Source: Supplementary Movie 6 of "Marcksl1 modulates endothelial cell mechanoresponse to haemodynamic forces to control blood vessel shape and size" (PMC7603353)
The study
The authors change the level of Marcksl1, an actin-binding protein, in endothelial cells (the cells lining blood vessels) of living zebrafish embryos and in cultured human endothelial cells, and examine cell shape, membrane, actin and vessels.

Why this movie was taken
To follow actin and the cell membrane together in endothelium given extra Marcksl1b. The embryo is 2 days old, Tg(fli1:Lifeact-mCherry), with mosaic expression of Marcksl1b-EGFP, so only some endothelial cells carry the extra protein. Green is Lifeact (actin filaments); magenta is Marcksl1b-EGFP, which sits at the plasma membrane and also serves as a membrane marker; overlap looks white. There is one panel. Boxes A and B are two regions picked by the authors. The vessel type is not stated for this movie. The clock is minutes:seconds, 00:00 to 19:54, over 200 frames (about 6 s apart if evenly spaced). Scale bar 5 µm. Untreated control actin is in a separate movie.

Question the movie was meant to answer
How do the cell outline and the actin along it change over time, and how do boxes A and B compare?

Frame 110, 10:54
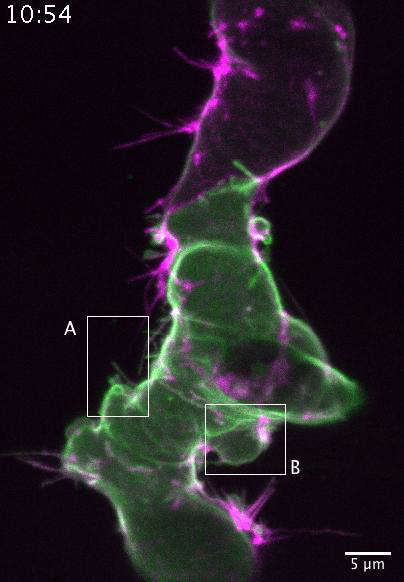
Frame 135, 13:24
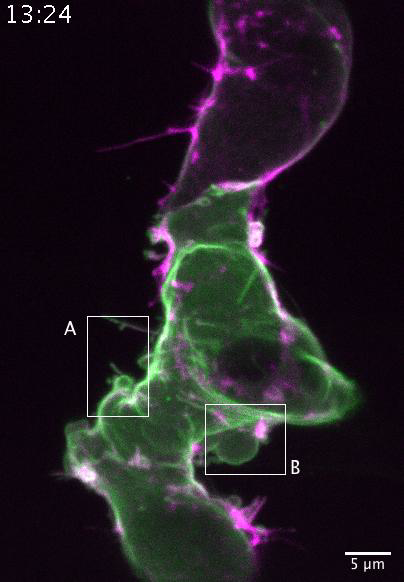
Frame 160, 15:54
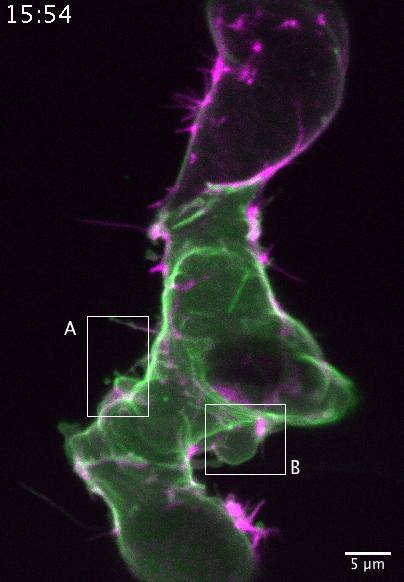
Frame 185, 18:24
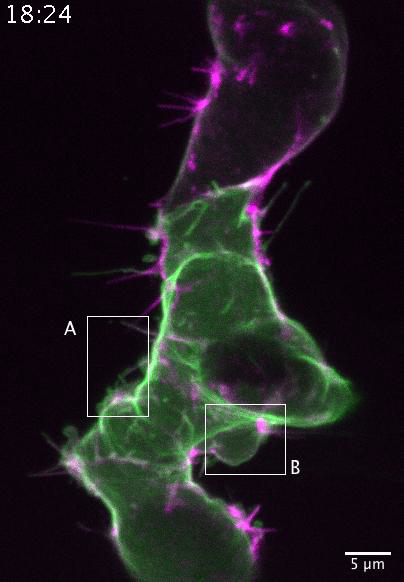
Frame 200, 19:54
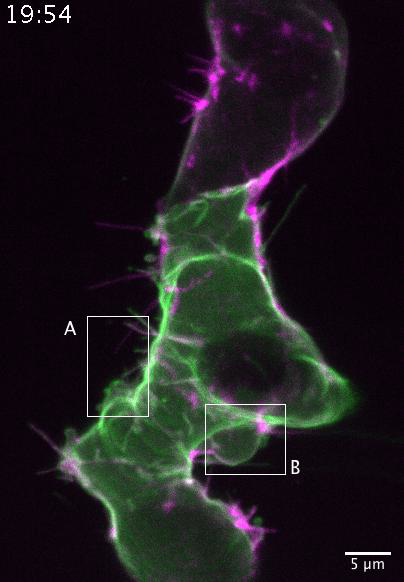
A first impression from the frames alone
An actin rod grows from the wall, stops, then shortens from its wall end while its far tip stays in place. Seen: the rod is short and joined to the wall at 10:12. Its tip advances about 4 µm by 14:42, roughly 1 µm/min, to a length near 6 µm. From about 15:18 to 18:24 the tip stays at nearly the same place, while the wall end recedes and a widening gap separates it from the wall. By 18:24 only a short distal piece remains. Established: a filopodium that withdraws normally pulls its tip back toward its base. Inference: the actin bundle may detach and disassemble from its pointed-end side while the tip stays anchored, perhaps to the surface of a neighbouring cell. Alternatively, the base may tilt out of the imaged depth. The notes record only that this spike lengthens and then shortens.

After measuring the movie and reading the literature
A membrane rod fades from its root first
On a fish blood vessel cell carrying extra Marcksl1b, one thin rod grew to about 5 µm from the cell edge and then vanished from its root while its far tip held still for about a minute, but the colour showing it is the tagged membrane protein and not actin, and its root may simply have gone out of focus.

The deciding test, finding the root in neighbouring z-slices, cannot be run on this file, and the nearest substitute gave a mixed answer. Of three rods followed in the movie, one fades from its root; the other two shorten in the ordinary way, tip toward root. None was seen to do it in the three other movies opened, which is a weak test.

What is seen: a thin straight rod grows from the wall just below the neck, from about 1.2 µm at 10:12 to about 5 µm by 15:00, at 0.7 µm/min on average. Its root stays at the wall until about 16:42. Then the third nearest the wall goes within about half a minute, the middle a minute later, and the distal piece after 18:24. The tip hardly moves until about 17:54, then draws back. The first reader's motion is right in outline, with a shorter rod, a later gap and a tip that does move at the end.

The identity is not as described. Fig. 6 shows the same blebs at the same times with Marcksl1b in magenta and Lifeact in green. The movie shows the reverse, and its red channel matches the published Lifeact-only panels. The upper cell's mainly magenta filopodia agree. So, despite the legend, green here is Marcksl1b-EGFP. The rod is rich in Marcksl1b; its red-to-green contrast is about 0.2, against 0.33-0.78 in three other thin structures, and its Lifeact is not separable from local texture. An actin bundle dissolving from its pointed end is therefore not supported.

The cause of the root's loss is untested. Near the wall the rod broadens as it dims, with its summed light conserved, which is what going out of focus would give; bending could too. The middle dims with little broadening, which speaks against blur there. Wall sharpness is steady, so there was no general focus shift. I favour a local change of depth, with true parting from the wall or a flattening fold still possible.

In the parts read, the paper counts filopodia and measures actin in blebs but does not mention this rod. Actin-poor tubules that detach are known for M6a, and separation of membrane and actin for I-BAR filopodia. What remains is one unexplained rod, and a practical warning to check this movie's colours against Fig. 6.

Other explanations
(1) The membrane tube truly parts from the wall and is lost toward a held tip: 20%. For: the middle dims without blurring, tip held, 2 of 2 other rods retract normally. Against: conserved blur at the root, 1 example, no z-slices, tip later moves, no fragment drifts away. Anchorage of the tip is untested.
(2) Actin bundle detaches and shortens from its pointed end (first reader): 4%. Against: the signal followed is the membrane protein; Lifeact is at the noise level. Chroma is horizontally subsampled, so red/blue contrast on a thin green line is, by inference, over-estimated.
(3) A fold, ridge or apical invagination seen edge-on that flattens: 15%. For: the rod lies within the outline, starts broad, and the wall hump at its root goes as it fades; broadening near the wall also fits. Against: straight, near constant width (0.5-0.66 µm, frames 150-168), blunt tip advancing.
(4) Bleaching, splicing, codec artefact: 1%. Interior green flat at 79-84, frame differences even.

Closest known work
Nearest: PMC3230579 (opened, passages): overexpressed M6a makes membrane tubules mostly without actin or microtubules, and many detach from the cell body. Same: overexpressed membrane protein, actin-poor tube, possible loss at the root. Differs: cultured cells, another protein, detached pieces vibrate freely whereas this rod is still.
PMC2682576 (opened, passages): GFP-I-BAR filopodia where actin lags or withdraws, leaving stationary or retracting actin-free segments. Differs: no root-first loss with a held tip in those passages.
PMC11257967 (opened, passages): review of scission of filopodia and microvilli into vesicles. Differs: no Marcksl1 endothelium in the passages read.
PMC7603353 (opened): early Marcksl1 blebs with little cortical actin; blebs, not rods.
Left as new: one rod in living endothelium that fades root-first, cause unknown.

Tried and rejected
Global focus drift, bleaching, repeated frames: rejected. Tissue drift as cause of the still tip: rejected. Late rise of Lifeact in the rod: seemed present but offset-line noise is as large, dropped. Bulk box A intensity as a channel test: mask caught wall, did not discriminate; I rely on the visual match with Fig. 6. External filaments without a wall join: withdrawn. Z-slice check: cannot be run.

